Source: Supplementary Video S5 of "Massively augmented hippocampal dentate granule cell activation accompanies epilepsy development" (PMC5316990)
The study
The authors use calcium imaging of many cells at once in mouse brain slices to ask how granule cells of the hippocampal dentate gyrus respond to stimulation of their input, the perforant path, in control mice and at several times after pilocarpine-induced status epilepticus (SE, a prolonged seizure), a model of temporal lobe epilepsy.

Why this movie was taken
It is one of five matching videos (control; 3-7 days, 14 days, 2-3 months and 6 months after SE). This one is the 6-month slice. The 350 µm horizontal slice from a male C57BL/6 mouse is bulk-loaded with the calcium dye Oregon Green BAPTA-1 (greyscale, brighter when calcium rises; used as a readout of action potentials in cell bodies). Swept-field confocal, 40x, single panel, 256 x 256 pixels, no drug mentioned. The perforant path receives 400 µA pulses, 10 at 1 Hz; a white circle at bottom right marks each pulse. Playback is real time. Methods give 55 frames/s, but 392 frames would then last only about 7 s, so the exact interval is unsure. No scale bar.

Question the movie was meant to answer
Which granule cells, and how many, change in calcium signal with each stimulus, and by how much, at this time after SE?

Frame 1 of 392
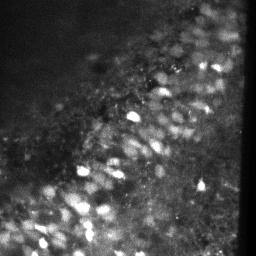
The granule cells of the dentate gyrus form the diagonal band of packed, oval cell bodies here, between two cell-poor zones that should be the molecular layer, where their dendrites lie, and the hilus; this frame alone does not settle which is which. Entorhinal axons of the perforant path excite those dendrites with glutamate. In healthy tissue, negative resting potentials and strong GABAergic inhibition let few granule cells fire, so the dentate acts as a gate into the hippocampus. When a cell does spike, voltage-gated calcium channels open and Oregon Green BAPTA-1 in its soma should brighten quickly, then fade more slowly. In other work, SE kills hilar neurons and drives mossy fibre sprouting, with partial reorganisation of inhibition. Ten pulses at 1 Hz ask how many cells this circuit, six months on, recruits each time.

The slice is at baseline: no pulse marker shows. Most somata glow moderately, as expected because this dye fluoresces at resting calcium. A few are far brighter, including an isolated, angular cell outside the band, perhaps an interneuron or glial cell. Their brightness could reflect heavy dye loading, raised calcium or damage, so it cannot yet be read as firing; only change from each cell's own baseline can show that.

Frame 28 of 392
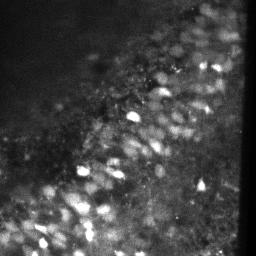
The granule cell layer stays quiet before the first pulse. No pulse marker appears, and no soma brightens and then fades beyond frame-to-frame flicker. Over about one second, if the later pulses come at 1 Hz, this gives no sign of spontaneous discharge, synchronous or in single labelled cells, even in tissue six months after SE. That fits cells held below threshold by their negative resting potential and remaining inhibition, although so short a window says little about rare firing.

The labelled somata do lose about 4% of their signal over this second, and the cell-poor tissue fades with them, so this is probably bleaching or a settling of the dye signal rather than falling calcium. Each cell's response must therefore be judged against its level just before a pulse. The very bright somata, including the angular cell outside the band, hold steady, so heavy dye loading or chronically raised calcium explains them better than a passing burst. Tonic firing remains possible, and because they are saturated, further rises in them could be hidden.

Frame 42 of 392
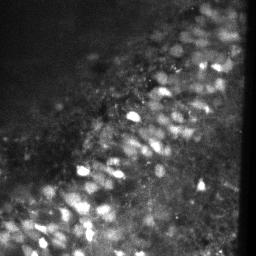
The first perforant path volley makes many granule cells fire together. The pulse marker is on at frames 39-41, and within one or two frames, under 0.1 s, somata along most of the band brighten; at frame 42 they are still near their peak. About a third of the somata that are not saturated rise clearly, typically by about 14-16%, while others between them barely change. A rise this fast suits glutamate release onto granule cell dendrites, a spike in cells that reach threshold, and calcium entry through voltage-gated channels in the soma.

The mixture is informative: neighbours share the stimulus and the same blurred light, yet some step up fully and some do not, so differing synaptic drive, excitability or inhibition probably sets which cells cross threshold. Poor dye loading could still hide some responders. An oval cell just outside the band rises as strongly as the band's own cells, so it too receives this input, directly or through the circuit. The angular cell and the brightest somata do not visibly change, but saturation keeps this from proving them silent.

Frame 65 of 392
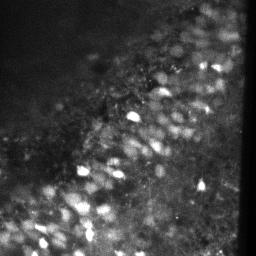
The granule cells are now recovering from the first volley: somata that stepped up just after the pulse dim smoothly, losing about half of the rise in roughly 0.3 s and most of it by frame 65, about one second after the pulse, without a second rise. No new pulse marker appears. This fast rise and slower fade is the shape expected of a calcium transient after a brief discharge, probably of one or a few spikes.

Probably the cells have repolarised and their voltage-gated calcium channels have closed, leaving pumps and exchangers to clear calcium, slowed by buffering from the dye itself. The responders do not come all the way down: relative to silent neighbours they remain a few percent higher than before the pulse, so some calcium is probably still uncleared when the next input is due. Labelled cells that did not respond fade only slightly, as before the pulse, so bleaching explains little of the responders' fall. No sustained or secondary discharge follows, so the circuit ends its response to a single volley six months after SE. The brightest somata and the angular cell outside the band stay steady.

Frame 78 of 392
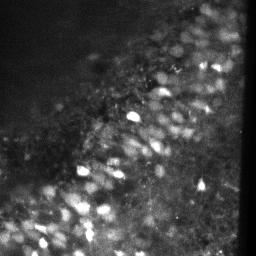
The second perforant path volley makes the granule cells fire again, and the current frame catches them partway through recovery. The pulse marker is on at frames 66-68; many somata along the band step up at once, as strongly as after the first volley, and by frame 78, about 0.4 s later at 1 Hz, they have lost roughly 60% of that rise. The oval cell just outside the band follows the same course. The repeat shows that the response is driven by the pulse and that the most easily recruited cells fire reliably.

The active set is not identical. About half a dozen somata that rose clearly with the first volley stay almost flat now, while one near the band's end that had been silent rises by nearly a fifth. Their neighbours behave differently, so this is a cell-by-cell change. Probably these cells sit close to threshold, where small differences in glutamate release, inhibition or membrane potential decide between a spike and none. No delayed or spreading discharge follows, and the angular cell outside the band remains steady.

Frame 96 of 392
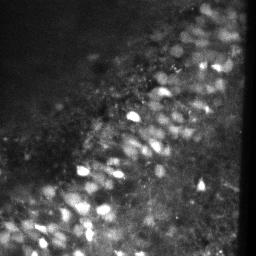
The granule cells answer their third perforant path volley, and the current frame catches them near the peak. The pulse marker is on at frames 92-94; by frame 96, about 0.15 s later at 1 Hz, somata along much of the band and the oval cell just outside it stand roughly 10-15% above their level just before the pulse. Between the second and third volleys no soma fired late or spontaneously.

About a third of the somata whose signal can be read take part, close to the share at the second volley, but a few have swapped roles. One that fired with both earlier volleys now gives only the small lift shared by its surroundings, and one that missed the second rises again. So the size of the population response stays about the same while some of its members change, as expected if each volley tests a pool of cells near threshold against the same inhibition. Three pulses at this rate bring no build-up: repetition has neither opened the circuit further nor exhausted the input. The angular cell stays steady.

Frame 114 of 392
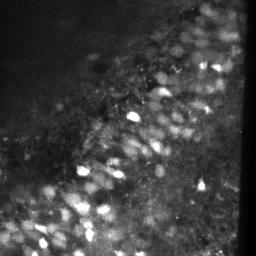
The granule cells recover from the third volley. Somata along the band that were near their peak at frame 96 dim together over this interval and reach their pre-pulse level by about frame 114, roughly 0.8 s after the pulse at 1 Hz, and none rises again. The oval cell just outside the band falls with them.

One of the very bright somata also shrinks back from near-saturation: its less saturated edge had risen with the volley, so strong labelling does not mean a silent cell. The time course fits calcium being pumped out and unbound from the dye after brief spiking. Bleaching alone would not explain it, because labelled cells that did not respond fade by only about 2% over the same frames, while the responders lose about 15%. Shared light from neuropil and deeper cells adds a few percent to every soma in the band, too little to account for the full responders. With no afterdischarge, the recruitment is broad but brief, probably ended by repolarisation and remaining inhibition.

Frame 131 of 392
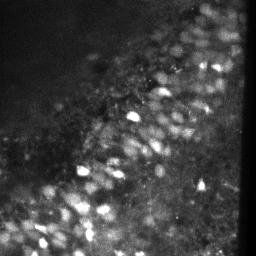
The granule cells take a fourth perforant path volley and again answer with a fast calcium rise. The pulse marker is on at frames 120-122. By frame 123, about 0.1 s later at 1 Hz, the oval cell just outside the band and about a third of the readable somata along the whole band are roughly 15% brighter; by frame 131 about 60% of that has gone. This suits calcium entry during one or a few spikes, followed by buffering and extrusion.

The oval cell and a core of band somata have now risen with all four volleys, by nearly the same amount each time, so their input is strong enough to bring them to threshold on every trial. Others work more like switches: one soma in the middle of the band fired with the first two volleys, missed the third and now rises by its full amount. A response that is either whole or nearly absent suggests a spike or no spike, rather than a graded calcium signal. There is no afterdischarge, and the angular cell outside the band holds steady.

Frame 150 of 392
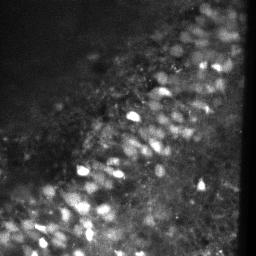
The granule cells answer the fifth perforant path volley as broadly as before, and are just past the peak. The pulse marker is on at frames 143-145; by frame 150, about 0.25 s later at 1 Hz, somata along the band and the oval cell just outside it have begun to fall but still hold about 12% above their pre-pulse level. Before the pulse no soma discharges late or spontaneously.

This marker comes slightly early, 23 frames after the fourth against the usual 26-28, yet the reliable cells respond at full size, so the slightly shorter gap costs them nothing visible. The switching soma in the middle of the band misses this volley after firing with the fourth, and its neighbours still rise, so the failure belongs to that cell. Probably each volley's mix of glutamate release and GABAergic inhibition leaves such cells just above or just below threshold. Repeated input produces no build-up six months after SE, and the angular cell stays steady.

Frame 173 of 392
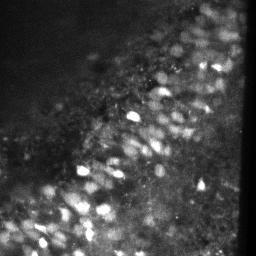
The granule cells settle after the fifth perforant path volley, then fire again with the sixth. The oval cell just outside the band and the responding somata dim to a low by frame 169. The pulse marker is on at frames 170-172, and by frame 173, about 0.1 s later at 1 Hz, the oval cell and somata along most of the band are about 16-18% brighter than just before. The response comes as quickly as in earlier trials, so it fits direct synaptic drive from the volley followed by spiking.

About a quarter to a third of the readable somata take part. The switching soma in mid-band, silent at the fifth volley, fires again, and one near the far end of the band that had answered every earlier volley now rises by less than half its usual amount. Differences like these between adjacent cells argue that each soma's own spiking, not blurred light alone, sets most of its signal. Between volleys nothing fires, so the network still returns to rest, and the angular cell stays steady.

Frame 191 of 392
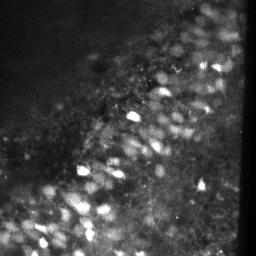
The granule cells are recovering from the sixth volley. The oval cell just outside the band and the responding somata along the band dim smoothly, with most of the loss over roughly half a second at 1 Hz, and no second rise. The spikes themselves would have ended long before; the slow tail probably reflects dye-bound calcium being released and cleared by pumps and exchangers.

The diffuse tissue on the oval cell's side of the band also rose with the pulse by about 2-3% and now dims, while the tissue just beyond the band's opposite edge barely changed. Calcium in dendrites or axons, or light from out-of-focus cells, therefore adds a little to the somatic signals, though far less than the full responders show. No late discharge or spread appears, so the sixth volley leaves no self-sustaining activity in this patch. The angular cell and the brightest band somata hold nearly steady.

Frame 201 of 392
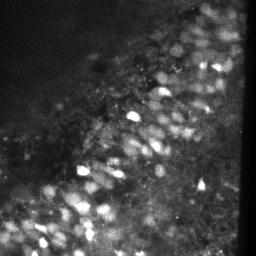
The granule cells answer their seventh perforant path volley quickly and along much of the band. Before it the responders are still easing down, with no early or spontaneous discharge. The pulse marker is on at frames 198-200, and by frame 201 the oval cell just outside the band and many somata are roughly 15% brighter than before the pulse, again within about 0.1 s at 1 Hz. That speed suits spike-driven calcium entry.

The number recruited is about the same, but this volley shuffles its members more than most. One bright soma toward the band's far end, which had fired with all six earlier volleys, now stays almost flat, and two that had fired clearly only with the first volley rise again at full size. Probably fluctuations in transmitter release and inhibition decide each of these cells' outcome, since neither fatigue nor a general rise in excitability would move neighbours in opposite directions. The response does not grow or spread with repetition, and the angular cell stays steady, though it is saturated.

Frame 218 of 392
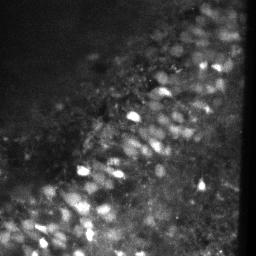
The granule cells recover from the seventh volley. The oval cell just outside the band and the responding somata along its whole length dim gradually through frame 218, about 0.75 s after the pulse at 1 Hz, with no second rise, which completes the shape of a stimulus-linked calcium transient.

The loss differs sharply between neighbours, large in those that fired and small in those that did not, so each cell's own calcium is being cleared. A slower dimming of a few percent also runs through the silent labelled cells over these frames; probably this is bleaching or a slight shift of focus, and it says nothing about calcium. No late discharge or spread appears. After seven pulses the responders still fall to a low between volleys, so extrusion and the brakes on firing are keeping pace with this rate. The angular cell stays steady.

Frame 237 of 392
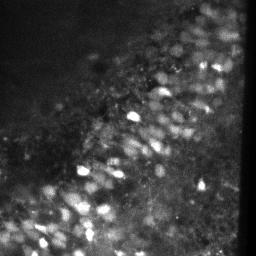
The granule cells answer the eighth perforant path volley with another fast calcium rise and are partway through recovery. The responders are at a low before the pulse, whose marker is on at frames 224-226. By frame 227, about 0.1 s later at 1 Hz, the oval cell just outside the band and about a quarter to a third of the readable somata have risen by roughly 11-14%, and by frame 237 less than half of that remains. This asymmetry fits brief calcium entry during one or a few spikes, followed by slower clearance and dye buffering.

The oval cell has now followed all eight volleys, so its recruitment is reliable rather than chance flicker. The bright soma that missed the seventh volley fires again at full size, which shows that its failure was a single missed spike and not fatigue or damage. The steady amplitude in cells that always respond gives no sign of progressive facilitation or failing inhibition. The diffuse tissue beside the oval cell also lifts by 2-3%, so calcium in dendrites or axons, or blurred light, still contributes. No second rise or spread follows, and the angular cell stays steady.

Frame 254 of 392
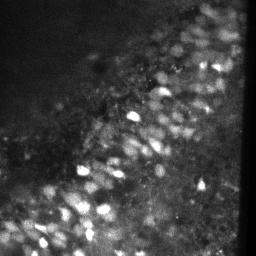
The granule cells finish recovering from the eighth volley, then fire with the ninth. The oval cell just outside the band and the responding somata dim from frame 237 to a low around frames 248-250. The pulse marker is on at frames 251-253, and by frame 254, about 0.1 s later at 1 Hz, the oval cell and about a third of the readable somata along the band are roughly 15% brighter. This order, pulse before rise, on every trial so far, means the spiking is evoked and not spontaneous.

In the reliable cells the step is as large as with the first volley, so nine volleys bring neither build-up nor failure. One band soma shows how local the decision is: it fires with nearly every volley but misses this one, as it missed the third. The oval cell's position leaves its identity open. Displaced granule cells occur in the hilus after SE in other work (PMC4706641), but an interneuron could follow the input too, so I would not count it as a typical granule cell. The angular cell stays steady, and nothing spreads beyond the volley's own response.

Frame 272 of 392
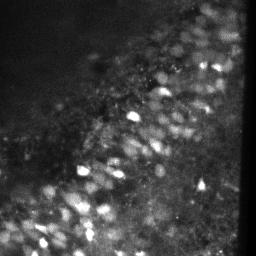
The granule cells are recovering from the ninth volley. The oval cell just outside the band dims gradually through frame 272, about 0.8 s after the pulse at 1 Hz, without a second rise, and responders along the whole labelled band fade with it, from the far end to one of the brighter cells at the other.

The long tail probably reflects slow calcium clearance prolonged by dye buffering, not continued firing. It brings the responders back to about where they stood before the pulse, yet compared with silent neighbours they still sit about 6% higher than before the train began, so a little calcium may be carried from one volley to the next without making the next response larger. The diffuse tissue on the oval cell's side also dims, so neuropil or out-of-focus cells may make some silent somata appear weakly responsive. The angular cell and the most saturated somata barely change. No late discharge appears, so even after nine volleys the circuit ends its response before the next input is due.

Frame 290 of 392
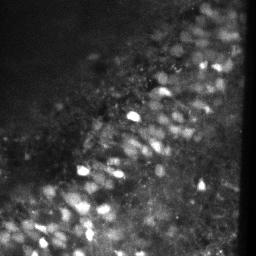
The granule cells answer the tenth and, by the protocol, last perforant path volley, and are now partway through clearing the calcium it let in. The oval cell just outside the band stays low up to the pulse marker at frames 278-280, is about 13% brighter by frame 281, about 0.1 s later at 1 Hz, then loses roughly 60% of that by frame 290. About a third of the readable somata along the band rise with it.

In cells that respond every time, this last rise matches the first, so synaptic input and excitability neither failed nor escalated over the train. The less reliable cells again differ: one near the band's end fires strongly here as it did only with the second volley, and the switching soma in mid-band fires after missing three in a row. A faint soma in the diffuse patch beyond the band rises by about 10%, as it has with each volley, so recruitment includes cells outside the layer. No second rise follows so far, and the angular cell stays steady. With no further pulse due, the coming frames can test whether the layer settles or discharges on its own.

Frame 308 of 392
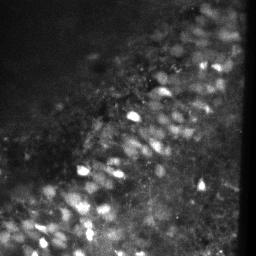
The granule cells clear the calcium left by the tenth volley and then stay quiet when an eleventh would have been due. The oval cell just outside the band and many moderately bright somata, including those toward the band's upper end, dim gradually through frame 308, about 1.1 s after the pulse at 1 Hz. The earlier rhythm would put another pulse near frame 305. No marker shows there, and by frame 308 no soma steps up as several did about 0.1 s after earlier pulses.

This omission works as a small built-in control. It suggests the earlier rises needed each perforant path volley and were not an intrinsic rhythm of the network, though the window past the expected time is still short. The slow tail probably still reflects pumps and exchangers working against dye buffering. The faint soma beyond the band dims too, so it, or the neuropil around it, probably shared the response. No afterdischarge appears so far, and the angular cell stays steady.

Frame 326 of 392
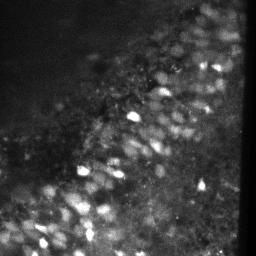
The granule cells stay silent through the whole window in which an eleventh response would have risen and begun to fade. No pulse marker appears, and from frame 308 to 326, about 1.8 s after the tenth pulse at 1 Hz, no labelled soma steps up, alone or together. The oval cell just outside the band and the cells that responded to the volleys still drift down by a further 2-4%, below their level before the tenth pulse, while silent labelled cells lose well under 1%. So a small residue of evoked calcium, left over from the train, is probably still being cleared now that no new volley refills it.

This strengthens the omission test, which was too short at frame 308: the rises depended on the volleys rather than on a rhythm of the network's own. It also argues against a delayed afterdischarge in this patch, so any recurrent excitation from sprouted mossy fibres, known from other work after SE, is not enough to sustain visible firing here. The angular cell stays steady; never having followed the pulses visibly, it could be saturated, damaged or non-neuronal.

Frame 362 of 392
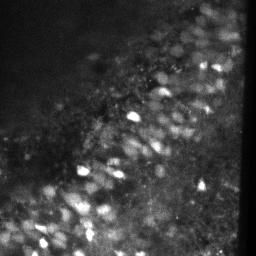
The granule cells remain at rest, with no late discharge, about 3.1 s after the tenth volley at 1 Hz. From frame 326 to 362 the oval cell just outside the band and the labelled somata hold nearly level, and none steps up around the two further times when a volley would have fallen at the earlier rhythm.

This plateau adds a control: with no pulses, responders and silent cells both fade by only about 1%, so the falls of roughly 15% after each volley were calcium being cleared and not bleaching. Pumps and exchangers have probably brought calcium back near its resting level.

The quiet does not show that recurrent mossy fibre synapses are absent. In other work, slices from pilocarpine-treated epileptic mice gave afterdischarges to mossy fibre stimulation when GABA-A receptors were blocked and magnesium was left out (PMC2871782), so remaining GABAergic inhibition and negative resting potentials could be masking such excitation here. Weak firing in the dimmest or saturated cells would still escape notice.

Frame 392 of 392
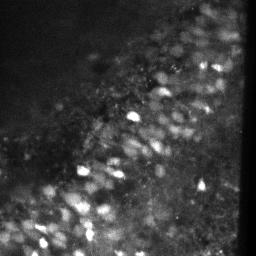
The granule cells stay at rest to the end of the movie, about 4.2 s after the tenth volley at 1 Hz. From frame 362 to 392, neither the oval cell just outside the band nor the labelled somata change beyond flicker, so their calcium has probably settled near its resting level and no late discharge appears.

Over the whole movie, about a third of the readable somata rose with each perforant path volley, by about 14% in those that fired, with no growth, failure or self-sustained firing. A core fired every time, others fired on some volleys and not others, and roughly another third gave no clear response of their own. The dentate six months after SE therefore lets many granule cells through this strong stimulus, yet still ends each response, probably through repolarisation and remaining inhibition. Recruitment this broad fits a weakened gate, because in other work perforant path stimulation activates only few granule cells in normal adult slices, and nearly all once GABA-A receptors are blocked (PMC8920506). Tying it to SE needs many slices, and this movie does not show whether lost inhibition, stronger input or more excitable cells is responsible.

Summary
Entorhinal axons of the perforant path release glutamate onto granule cell dendrites. Cells that reach threshold spike, voltage-gated channels admit calcium, and pumps and exchangers then clear it; Oregon Green BAPTA-1 reports this in the soma. The slice was quiet until the first pulse (frame 39, about 1.4 s if pulses come at 1 Hz). Ten volleys followed, with markers starting at frames 39, 66, 92, 120, 143, 170, 198, 224, 251 and 278, and every one evoked a response along most of the labelled band. Somata rose within about 0.1 s, lost half the rise in about 0.3 s and most of it before the next pulse; a residue of a few percent cleared only after the train. The cells that always responded rose as much to the last volley as to the first. No labelled soma fired visibly between volleys or in the 4 s after the last. Repolarisation and surviving GABAergic inhibition probably ended each response, though the movie tests neither.

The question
This movie answers it for one slice. Of about 66 labelled somata that are not saturated, 18-26 rose by more than 8% with each volley, typically by about 14%; the same windows without a pulse never gave more than about 3%. About ten fired every time, about half fired at least once, and about a third gave no clear response. Frames 38-42, 91-96 and 169-173 show the rise, 96-114 and 254-272 the decay, and 326-392 the resting plateau. In the matching control movie, measured in the same way, at most two of about 90 cells exceeded 8% with any volley. The 14-day movie was also sparse, while the 3-7-day and 2-3-month movies were broadly active like this one. That fits a dentate gate that is weak again, or still weak, six months after SE, but each movie is one slice, and dye loading and depth differ. The counts are approximate because saturated and unlabelled cells are lost and neuropil adds a few percent. The cause is not tested: lost inhibition, stronger input and more excitable cells would all look alike here.

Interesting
1. About a dozen somata behave like switches, rising by about 14% on some volleys and only by the 2-4% shared by their surroundings on others, while neighbours do the reverse. This is probably a spike or no spike in cells near threshold, with fluctuating release or inhibition deciding. The all-or-none pattern is sure, its cause unknown. Patch recording from such cells during imaging, with and without a GABA-A blocker, would tell.

2. The oval cell just outside the band follows all ten volleys by 10-16%, and a faint soma beyond it follows them too. The oval cell could be a displaced granule cell or an interneuron. Its response is sure, its identity unknown. Dye filling and Prox1 or GAD67 staining would tell.

3. A process running from a band soma into the tissue on the oval cell's side brightens with the volleys and rises least on the two its soma misses. It tapers like a dendrite, and this tissue responds more than the tissue beyond the opposite edge, so this side is probably the molecular layer; a basal dendrite or axon entering the hilus remains possible. Confidence is moderate to low. Calbindin staining, or a filled cell, would settle it.

4. The angular cell and the most saturated somata show no pulse response, while one near-saturated soma does at its edge. Non-responders could be damaged, non-neuronal or simply clipped. Lower gain or a low-affinity dye, with viability and cell-type staining, would separate these.

